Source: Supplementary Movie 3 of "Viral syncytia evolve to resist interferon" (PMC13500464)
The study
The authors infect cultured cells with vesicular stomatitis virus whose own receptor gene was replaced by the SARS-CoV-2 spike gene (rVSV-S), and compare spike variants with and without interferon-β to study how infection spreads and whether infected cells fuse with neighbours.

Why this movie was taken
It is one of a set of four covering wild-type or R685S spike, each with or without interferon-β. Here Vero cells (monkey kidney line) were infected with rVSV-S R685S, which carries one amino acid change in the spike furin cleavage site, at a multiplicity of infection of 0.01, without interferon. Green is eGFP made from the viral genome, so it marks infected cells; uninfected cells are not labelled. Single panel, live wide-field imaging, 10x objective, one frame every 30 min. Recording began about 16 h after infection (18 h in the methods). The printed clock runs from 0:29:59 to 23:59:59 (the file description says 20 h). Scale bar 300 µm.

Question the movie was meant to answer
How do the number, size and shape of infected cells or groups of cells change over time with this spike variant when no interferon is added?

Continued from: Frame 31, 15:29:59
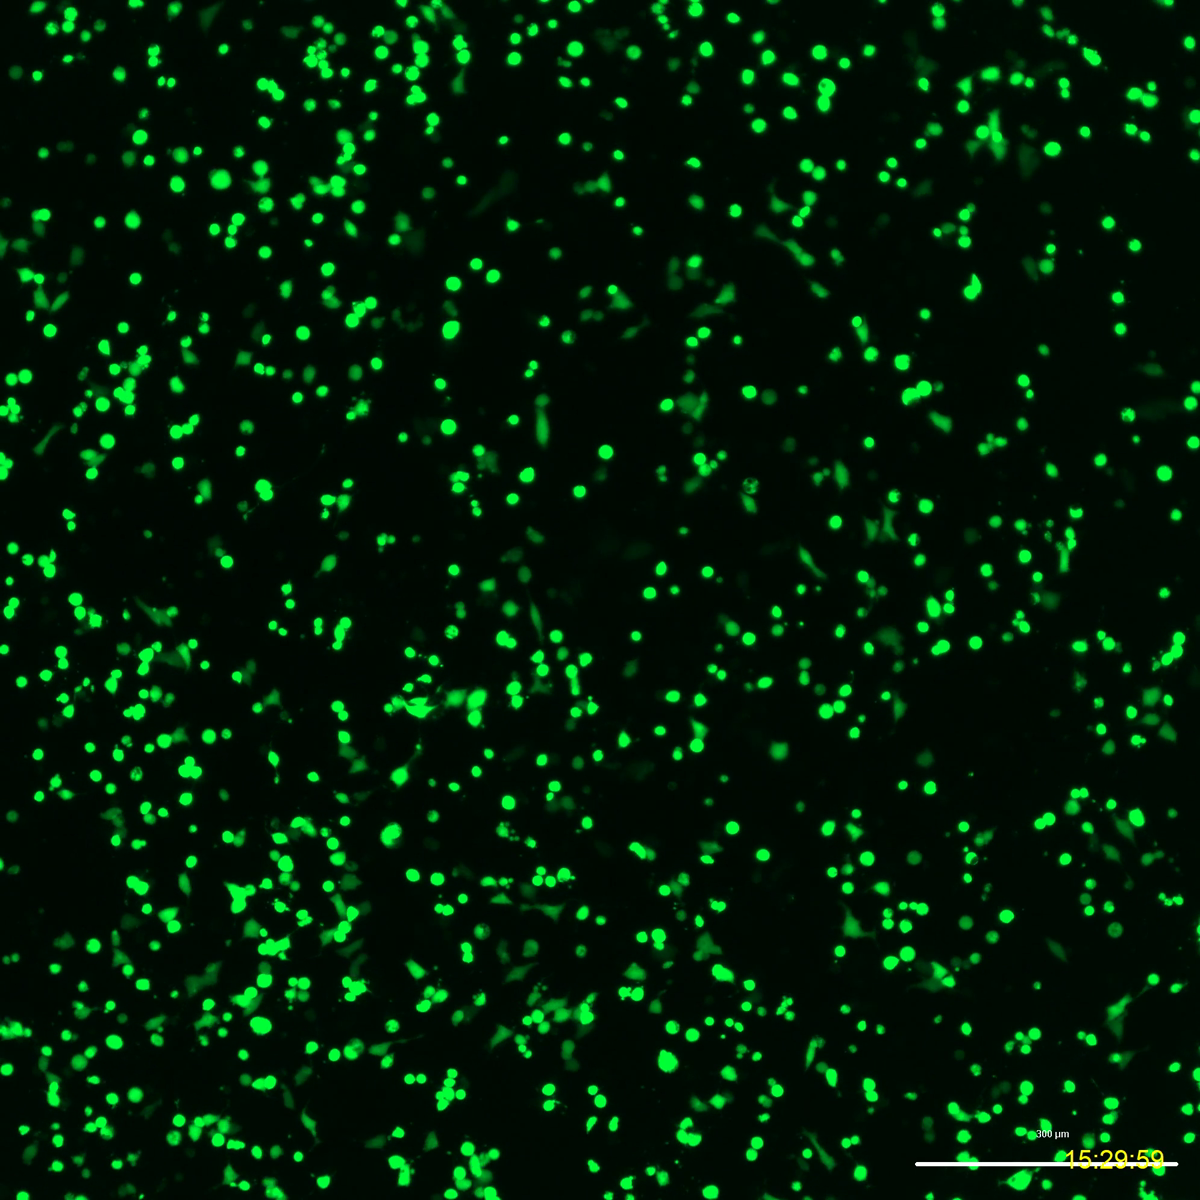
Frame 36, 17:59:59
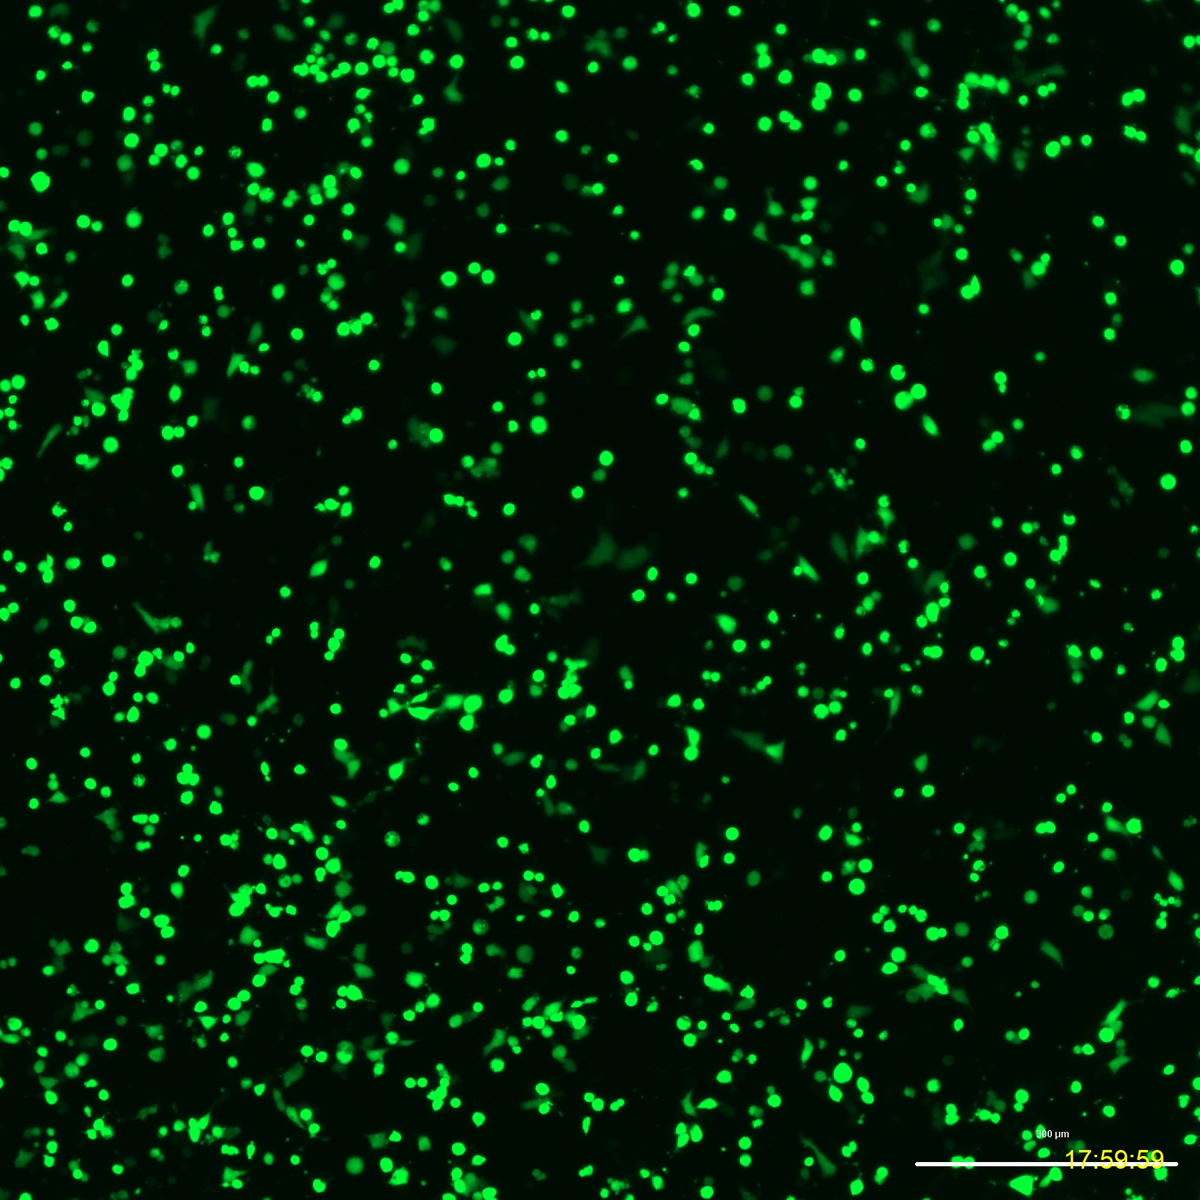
Infected Vero cells remain spread between early viral gene expression and death, and several now move visibly from one stage to the next. Near the centre, two broad, flat cells that were barely detectable gain eGFP steadily from frame to frame, as viral transcription builds up. A dark line separates them throughout, so they are more likely neighbours than a small syncytium. A spindle-shaped cell above them shows how fast rounding can be: it is smooth and spread at 17:00, covered in blebs at 17:30 and a single bright sphere at 18:00. That looks like violent cortical contraction as the cell loses its hold. A spread cell right of centre has just entered the same blebbing stage. It may be apoptotic, but eGFP alone does not report that. The vacuole-riddled cell nearby is gone, again fitting swelling and membrane failure.

The chain right of the upper centre now includes rounder, more separate cells, so it was probably neighbours in contact. The branched patch's remnant barely changes and recruits no one; a small, stalled fusion remains possible. Without any growing syncytium, spread by released virus still fits best.

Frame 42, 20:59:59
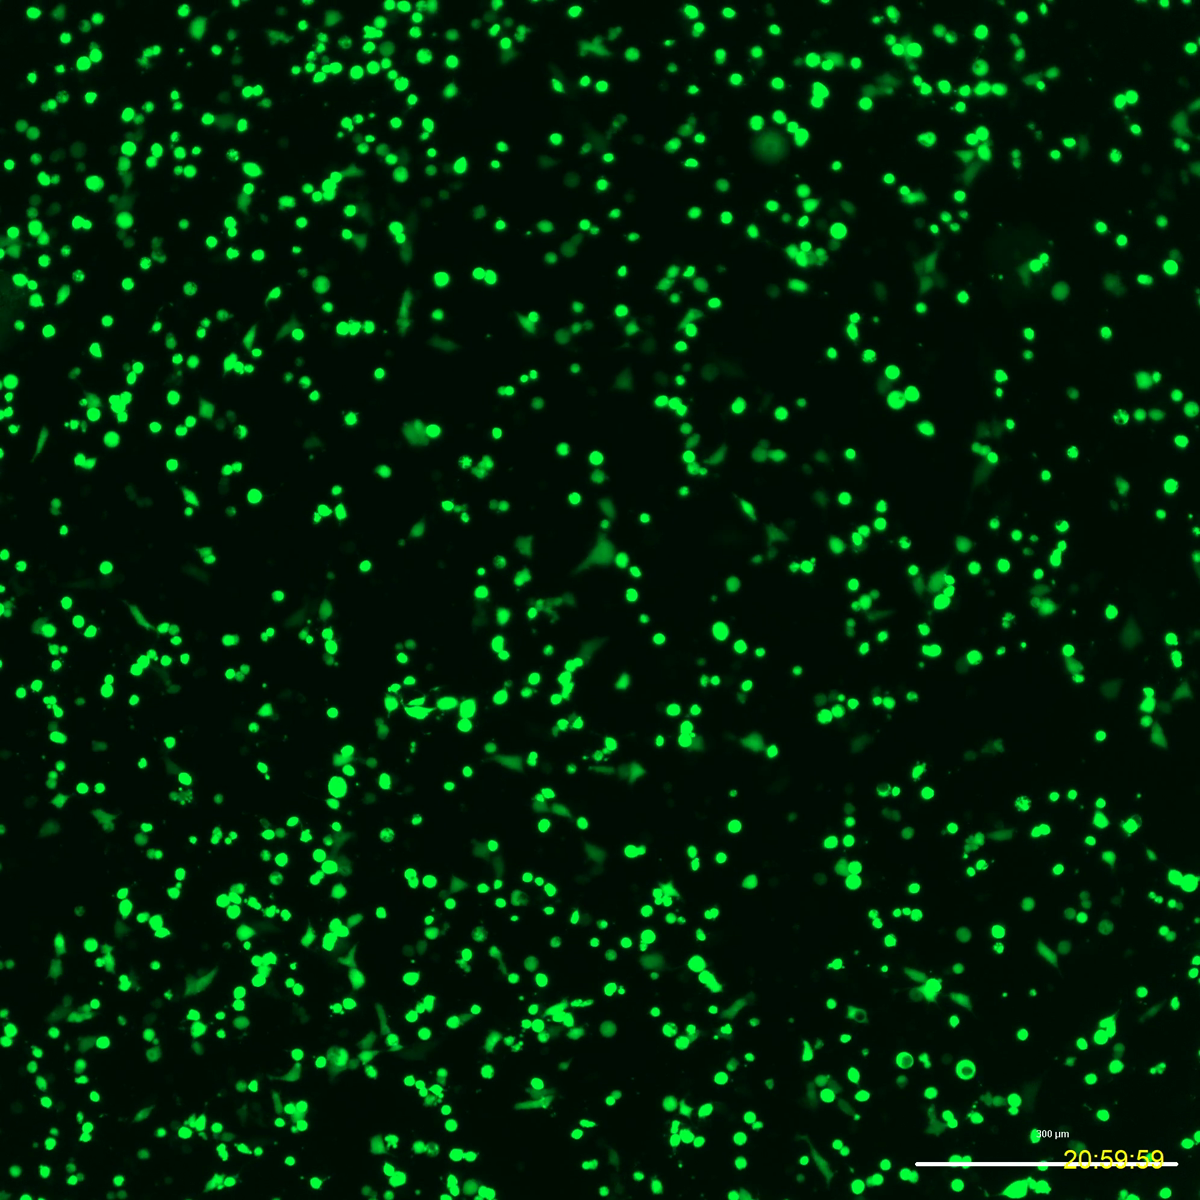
The two flat cells at the centre now behave as individuals, because they enter cytopathic rounding at different times. The right one is covered in blebs at 19:30 and has condensed into a bright sphere by 20:00, which then persists, while the left one stays spread as a triangular cell and keeps gaining eGFP. In a syncytium with shared cytoplasm, both halves would probably have retracted together. The blebbing cell right of centre also becomes a smooth sphere by 19:00. Transient blebbing therefore often accompanies retraction and does not by itself mark the end of the cell.

Below the centre, two faint, stretched cells brighten without rounding, so viral expression is still rising in some newer infections, and countable infected bodies increase from about 960 to 1,010. At the late end, one angular cell at lower right slowly opens a single large vacuole. Rounder hollow bodies there appear whole between frames, so they probably drifted in. The large, bright disc seen only at 18:30 was probably a detached body drifting through too.

The branched patch's remnant persists without recruiting neighbours, and infection stays mostly single-celled, with no syncytial growth.

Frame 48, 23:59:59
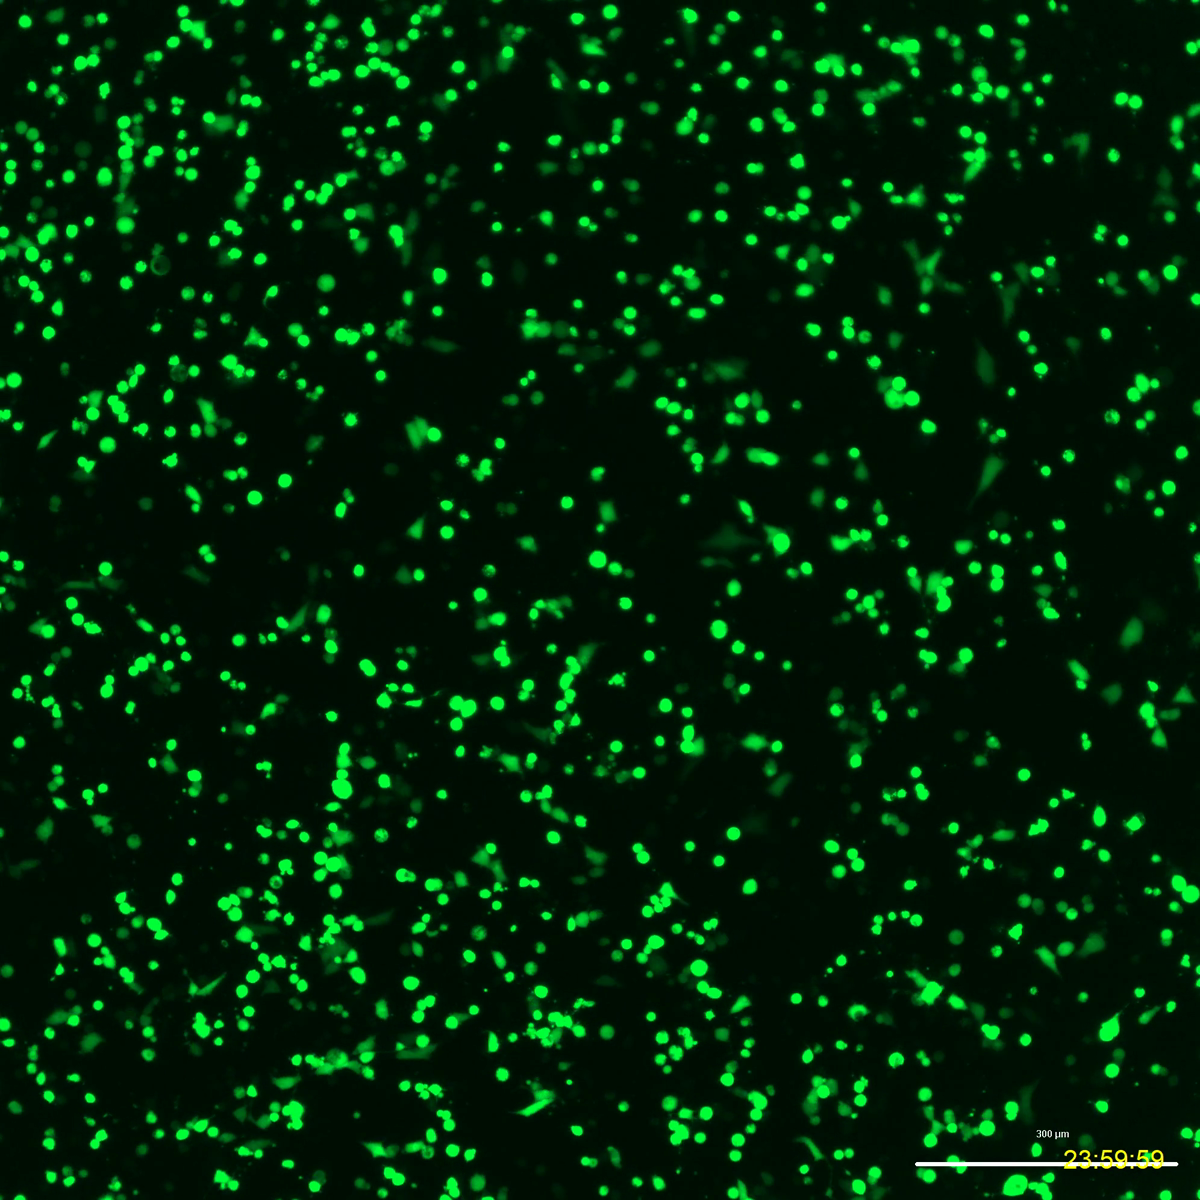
The infected Vero cells end the recording close to balance, with about 1,015 countable bodies against 1,010 three hours earlier, as VSV gene expression rises in some cells while others die. At right, several long, flat cells that were barely detectable gain eGFP gradually without rounding, as do a broad patch above the centre and faint cells beside it. They are probably newer infections, or cells in which viral transcription builds slowly.

The triangular cell at the centre contracts, blebs at 22:30 and is one bright sphere by 23:00, repeating what its neighbour did three hours earlier and supporting two separate cells. Of the two stretched cells below it, the right one breaks into small pieces instead, possibly by apoptosis. In the lower half, a mottled round cell swells into a large, dim disc over about two hours and then vanishes, the most complete sequence so far for swelling followed by probable membrane failure.

A bright, jagged group left of and below the centre also breaks into smaller pieces. By the end, most infected cells remain single or in small contact groups, with no expanding syncytium. That fits spread by released virus, though small fusions cannot be excluded.

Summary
The rVSV-S genome drives eGFP in infected Vero cells, while its spike can mediate both entry by new virions and cell-to-cell fusion. At 0:29:59, infection was already widespread, with many flat or spindle-shaped cells among bright spheres. The infected population then grew, fastest in the first six hours and more slowly, in steps, to the end, while bright spheres came to dominate. This is typical VSV cytopathic rounding, probably following host shutoff and cytoskeletal damage.

Cells progressed asynchronously. Several spread cells broke out in blebs for about one frame and then condensed into a bright sphere that could persist for hours; others fragmented. A few became vacuolated or swollen and dim before vanishing, probably as membranes failed. Faint, spread cells kept gaining eGFP up to 23:59:59, so newer or slower infections more than replaced losses. The main candidate syncytium collapsed by 12:29:59 and never visibly recruited neighbours. Two flat central cells rounded separately, around 19:30 and 22:30.

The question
Number: countable infected bodies rise from about 570 at 0:29:59 to 815 at 6:29:59, 890 at 12:29:59 and 1,015 at 23:59:59. Separating clumps and fragments inflate the rise somewhat, but new cells also light up on previously dark ground. Size and shape: outlines become smaller and rounder, from flat or spindle-shaped to spheres about 12–14 µm across, while a minority stay spread. Groups remain small and mostly resolve into individual cells; no expanding syncytium appears, and at most a few round bodies exceed 20 µm in any frame sampled. That fits spread mainly by released virus, although cytoplasmic eGFP cannot exclude small fusions.

The companion movies show what fusion and interferon would change. Wild-type spike with interferon gives branched patches well over 100 µm across, and without interferon its large round bodies (over 20 µm) increase from about 4 to 40. R685S with interferon falls from about 55 infected bodies to 29. So weak visible fusion goes with R685S, and growth of this infection goes with absent interferon. There is one field per condition, and starting numbers differ. In other work, mutating the multibasic cleavage site blocked spike-driven syncytia (PMC7861537).

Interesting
First, blebbing and swelling look like different events. Blebbing often lasts about 30 minutes and ends in an intact-looking sphere, whereas swollen dim discs vanish, best seen between 21:00 and 23:59:59. Blebbing could be contraction during detachment or early apoptosis; swelling could be lytic death or secondary necrosis. I am fairly sure of the shapes but not the pathways; live caspase-3/7 reporters, a membrane-impermeant dye and caspase or necroptosis inhibitors would separate them.

Second, some cells, such as the long ones at right near the end, gain eGFP slowly and stay flat. They may be late infections, have low ACE2, or carry defective genomes that slow replication. I am moderately sure of the slow gain; synchronized infection, ACE2 staining and single-cell viral RNA measurements would test this.

Third, rounded cells and clumps appear to detach and drift, with large bodies arriving and leaving within an hour. They might carry infection to distant cells, but this is speculative. Faster imaging, photoconvertible tagging of infected cells, and an overlay that restricts virion diffusion would distinguish this from spread by free virus.

